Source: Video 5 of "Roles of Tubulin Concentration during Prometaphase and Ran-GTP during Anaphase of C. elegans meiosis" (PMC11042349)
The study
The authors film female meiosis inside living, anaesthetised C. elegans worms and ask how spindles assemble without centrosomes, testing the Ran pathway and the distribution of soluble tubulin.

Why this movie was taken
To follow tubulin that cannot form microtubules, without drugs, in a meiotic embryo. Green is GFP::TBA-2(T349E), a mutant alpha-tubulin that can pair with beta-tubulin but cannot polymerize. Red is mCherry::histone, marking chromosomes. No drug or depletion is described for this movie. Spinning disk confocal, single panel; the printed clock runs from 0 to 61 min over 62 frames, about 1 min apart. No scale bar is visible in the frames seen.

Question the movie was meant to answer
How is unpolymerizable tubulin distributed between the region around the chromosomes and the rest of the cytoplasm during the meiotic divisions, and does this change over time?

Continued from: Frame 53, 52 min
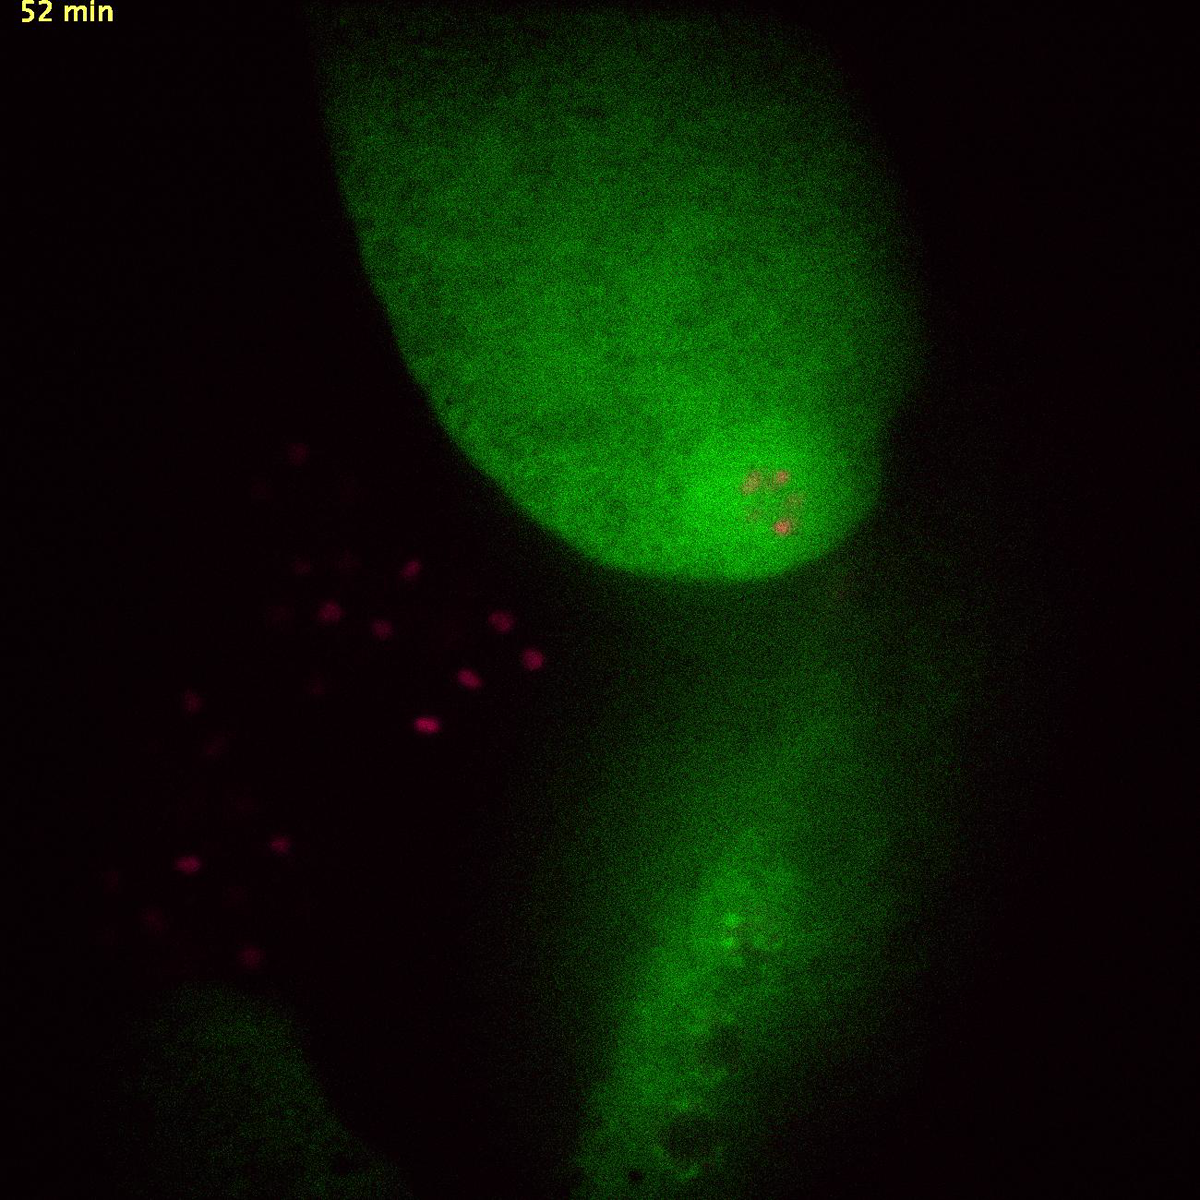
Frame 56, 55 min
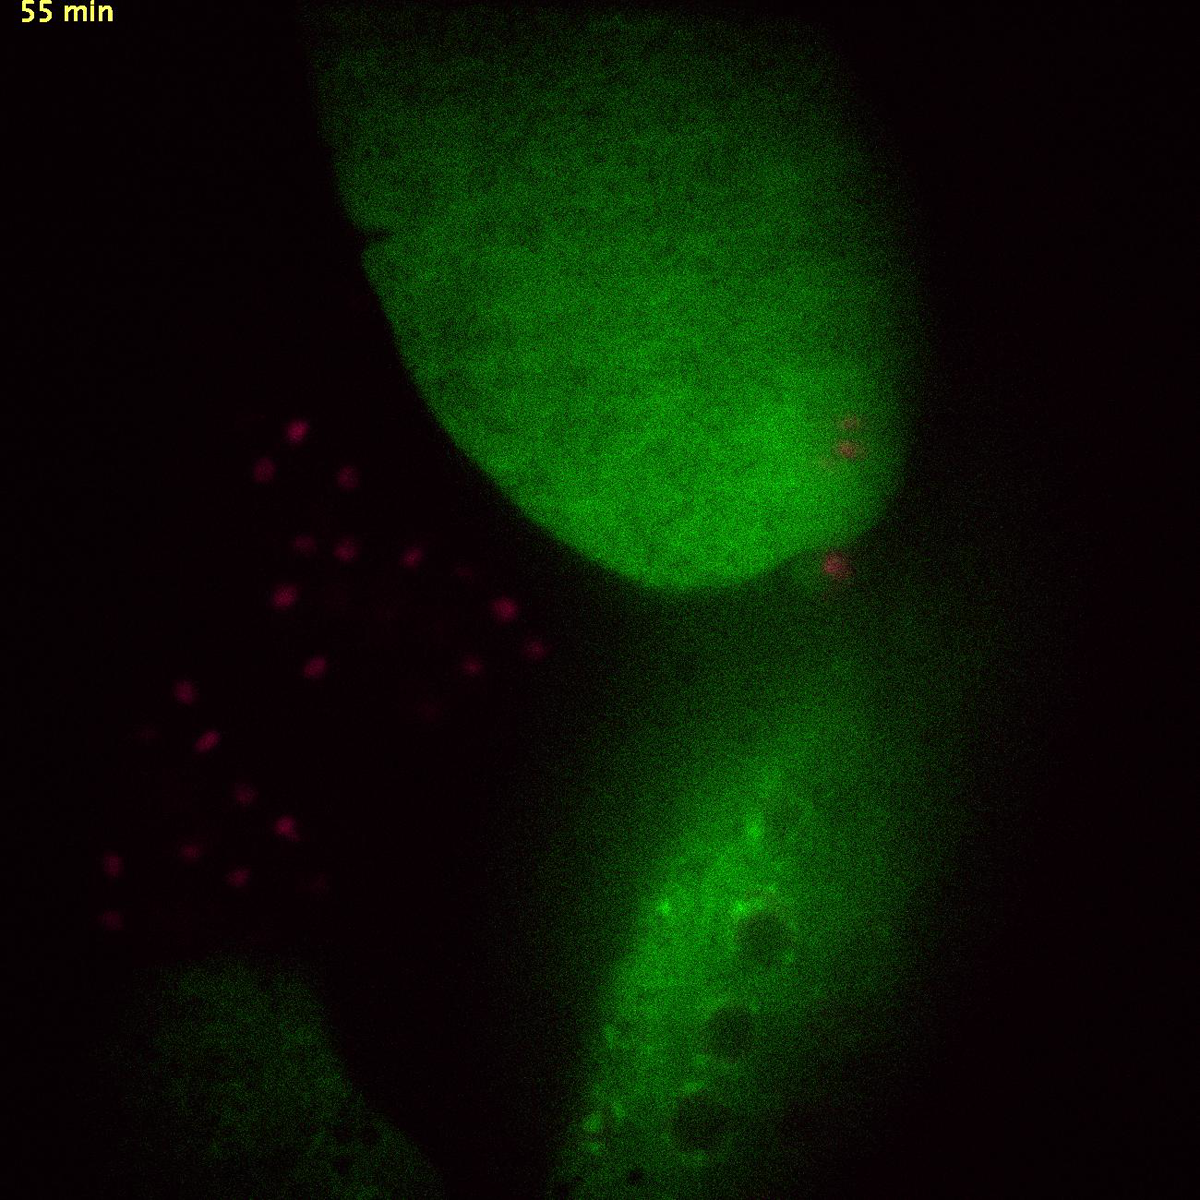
The embryo is probably entering anaphase II, with its cortex becoming contractile again as in the first division. The flank notch seen at 52 min smooths out, while a new indentation forms near the chromosomes and a small cleft on the far flank deepens through 55 min. These changes favour cortical contraction over squeezing by tissue, since nothing visible presses on the far flank.

The inner chromosomes lie nearer the cortex, as about four bodies at 53 to 54 min and only two at 55 min. A focus jump at 54 min prevents reading this as segregation. It also sharpens a histone body outside the embryo, in the indentation; its faint trace at 52 min suggests the first polar body rather than a newly expelled set, supporting completed extrusion.

Mutant tubulin is still enriched at 53 min but only weakly by 55 min. This resembles the anaphase I fade and may mark dispersal of the soluble-dimer zone, although the focus jump could contribute.

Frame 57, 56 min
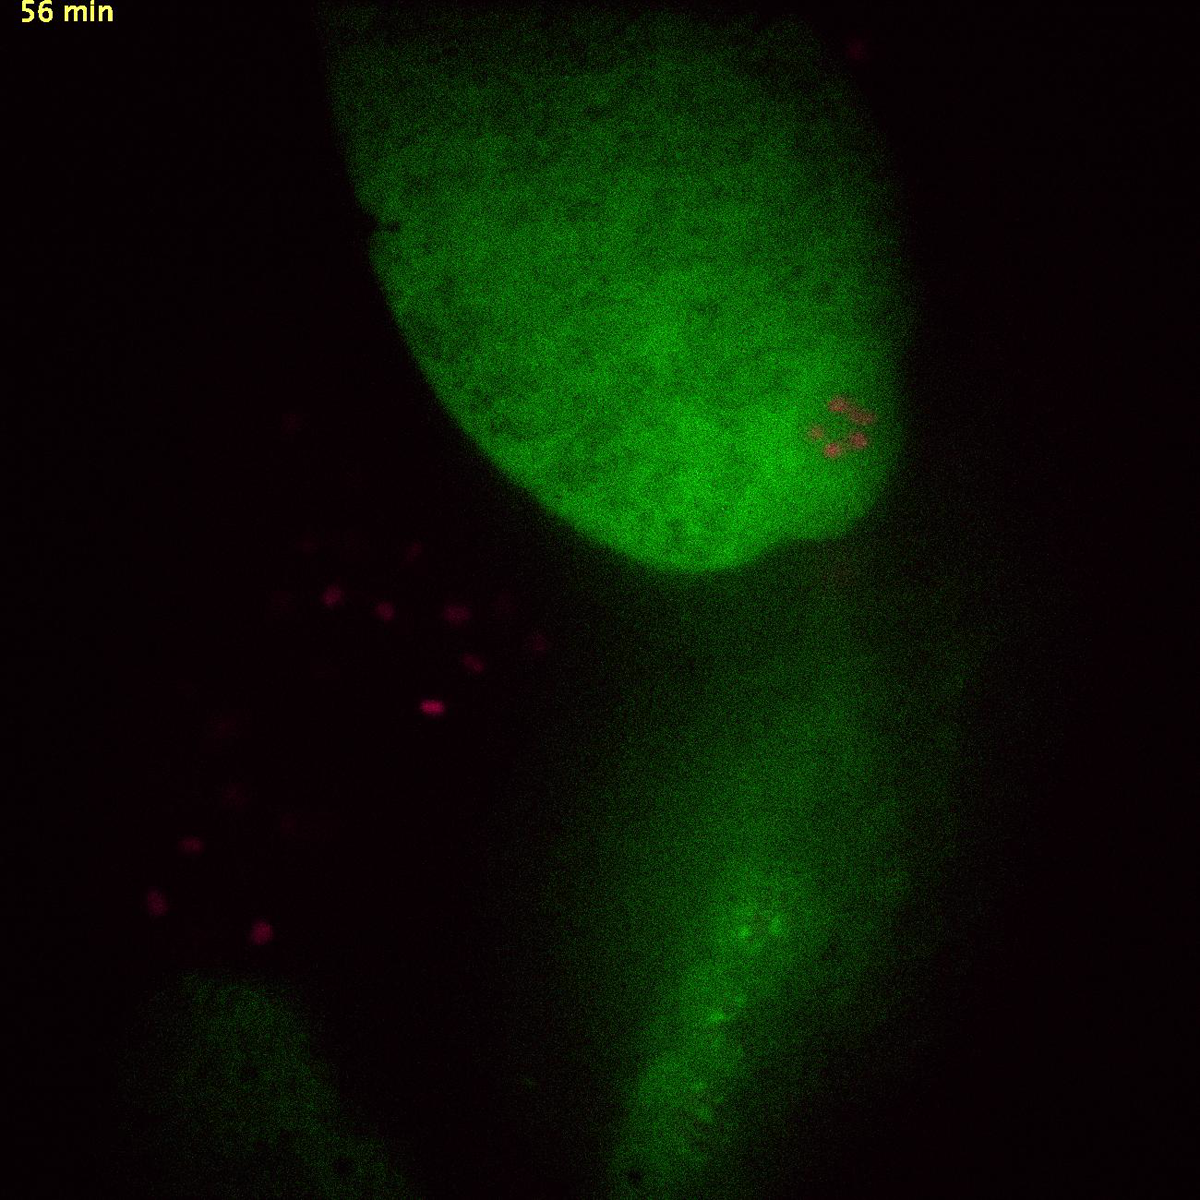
The embryo's inner chromosomes now lie end-on beneath the cortex, most likely in early anaphase II, although a metaphase II plate is not excluded. mCherry::histone resolves an open ring of about five bodies, one elongated and possibly two chromosomes touching. Six sister-chromatid pairs on a plate would look like this, but so would one departing set viewed along the spindle axis, with its partner at another depth. The two bodies at 55 min were probably only part of this group. Another focus jump, clear from the changed sperm and adjacent tissue, explains their return and the near-disappearance of the probable first polar body.

The soluble-dimer zone favours anaphase. Mutant tubulin beside the ring is only about 1.2 times as bright as more distant cytoplasm, as at 54 to 55 min, against about 1.5 times through 52 min. The sperm show that focus has returned close to the plane of 45 to 53 min, so defocus alone does not explain the loss, although the ring's position at the cortex may contribute. The indentation near the chromosomes and the far-flank cleft both persist, consistent with sustained cortical contractility.

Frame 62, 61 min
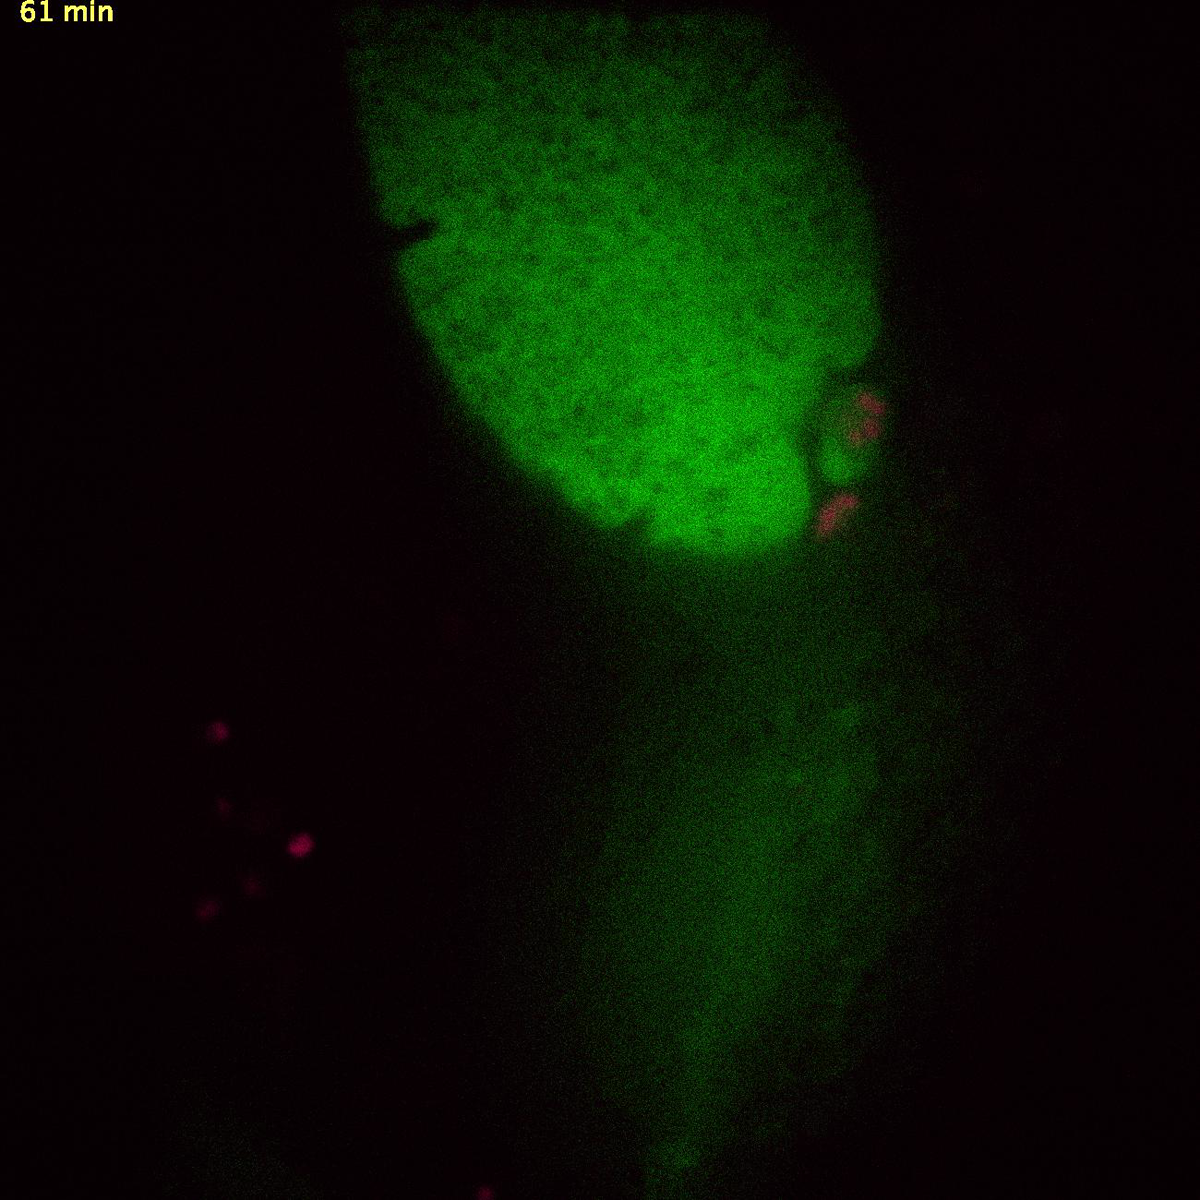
The embryo is most likely pinching off its second polar body, which would complete meiosis II. The chromosome ring stays at the cortex and becomes more compact from 58 to 60 min, while the indentation beside it deepens and another notch forms in the rear cortex. At 61 min this chromosome group lies in a small lobe containing mutant tubulin, divided from the embryo by a tubulin-poor cleft. A focus jump at 61 min makes the separation look abrupt, and a connection out of plane remains possible. The other histone body, just outside the embryo, is probably the first polar body; its flare at 60 min is at least partly focus.

The ring is therefore probably the outgoing anaphase II set seen end-on. The retained maternal set is not visible, probably because it lies at another depth. Mutant tubulin no longer forms a bright zone around the ring: from 57 to 60 min the chromosomes sit in a rounded, tubulin-poor patch about a third dimmer than the cytoplasm just inward. Soluble dimers have thus lost their enrichment here, and the patch may be the forming polar body, packed with chromatin, although chromosomes displacing tubulin at the thin cell edge would look similar.

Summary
The embryo completes most of female meiosis, with soluble tubulin concentrated around its chromosomes before each division. From 0 to 8 min the cell, most likely a newly fertilised embryo, squeezes out of the spermatheca with its condensed chromosomes trailing. Mutant tubulin forms a fibre-free oval around them, distinct by 8 min, that travels with them through meiosis I. The zone weakens from about 24 min, and from 29 to 31 min two chromosome sets part. The cortex then buckles, and the outer set probably leaves as the first polar body by 38–39 min. The zone returns around the retained chromosomes from 41 min, is clear by 43–44 min and persists through 52 min. It fades again at 53–54 min as the cortex becomes contractile, and by 61 min a chromosome group occupies a lobe separated by a cleft, probably the second polar body. The retained maternal set is not seen, and no pronucleus forms. In other C. elegans embryos microtubules and actomyosin drive these steps; neither is visible here.

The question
The movie largely answers it. Tubulin that cannot polymerize is about 1.7–1.8 times as bright around the chromosomes as in cytoplasm further in from 8 to 22 min, and about 1.5 times from 45 to 52 min. The zone is wider than the chromosome cluster, so binding to chromosomes alone is unlikely to explain it. Enrichment falls to about 1.4 times by 25 min, just before the sets visibly part, is nearly absent at 40 min and recovers by 43–44 min, which argues against bleaching as the cause. In meiosis II it drops to about 1.2 times at 54 min, stays low when focus returns at 56 min, and is about 1.1 times by 57–60 min, so a second dispersal is likely. These ratios come from one embryo in one plane and include out-of-focus light and the cell's own brightness gradient, so they show the cycle but not its mechanism or exact timing.

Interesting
1. The zone contains fewer dark, probably organelle-filled spots than the surrounding cytoplasm. This fits other work: ER, mitochondria and yolk granules are excluded from the nuclear and spindle volume through metaphase I [PMC12495482], and ER is sheet-like in both metaphases but dispersed in both anaphases [PMC11288632]. In the same study, GFP::GCN4-pLI, a GFP fusion without tubulin, is also reported to concentrate there and disperse with the ER envelope, so excluded volume may suffice. Fairly sure of the pattern, less sure of the cause. Test: force ER into the spindle volume and ask whether mutant tubulin loses its enrichment.

2. The cortex indents far from the chromosomes around both divisions, at 32–36 min and most deeply at 61 min. Shallow ingressions throughout the cortex accompany normal meiosis I polar body extrusion, driven by actomyosin and limited by cortical microtubules [PMC10569601]; the deep meiosis II cleft is less expected. Fairly sure of the notches; squeezing by tissue remains possible. Test: image myosin and membrane through meiosis II, with and without anaesthetic.

3. The neighbouring tissue is probably a germline arm, because its nuclei carry peripheral mCherry::histone rings. Bright specks on the nuclear rims, clear at 13 and 33 min, fit germ granules, which overlie nuclear pores in pachytene germ cells [PMC12050070]. Fairly sure of the tissue, unsure of the specks. Test: image a P-granule marker with the mutant tubulin, and worms without GFP.

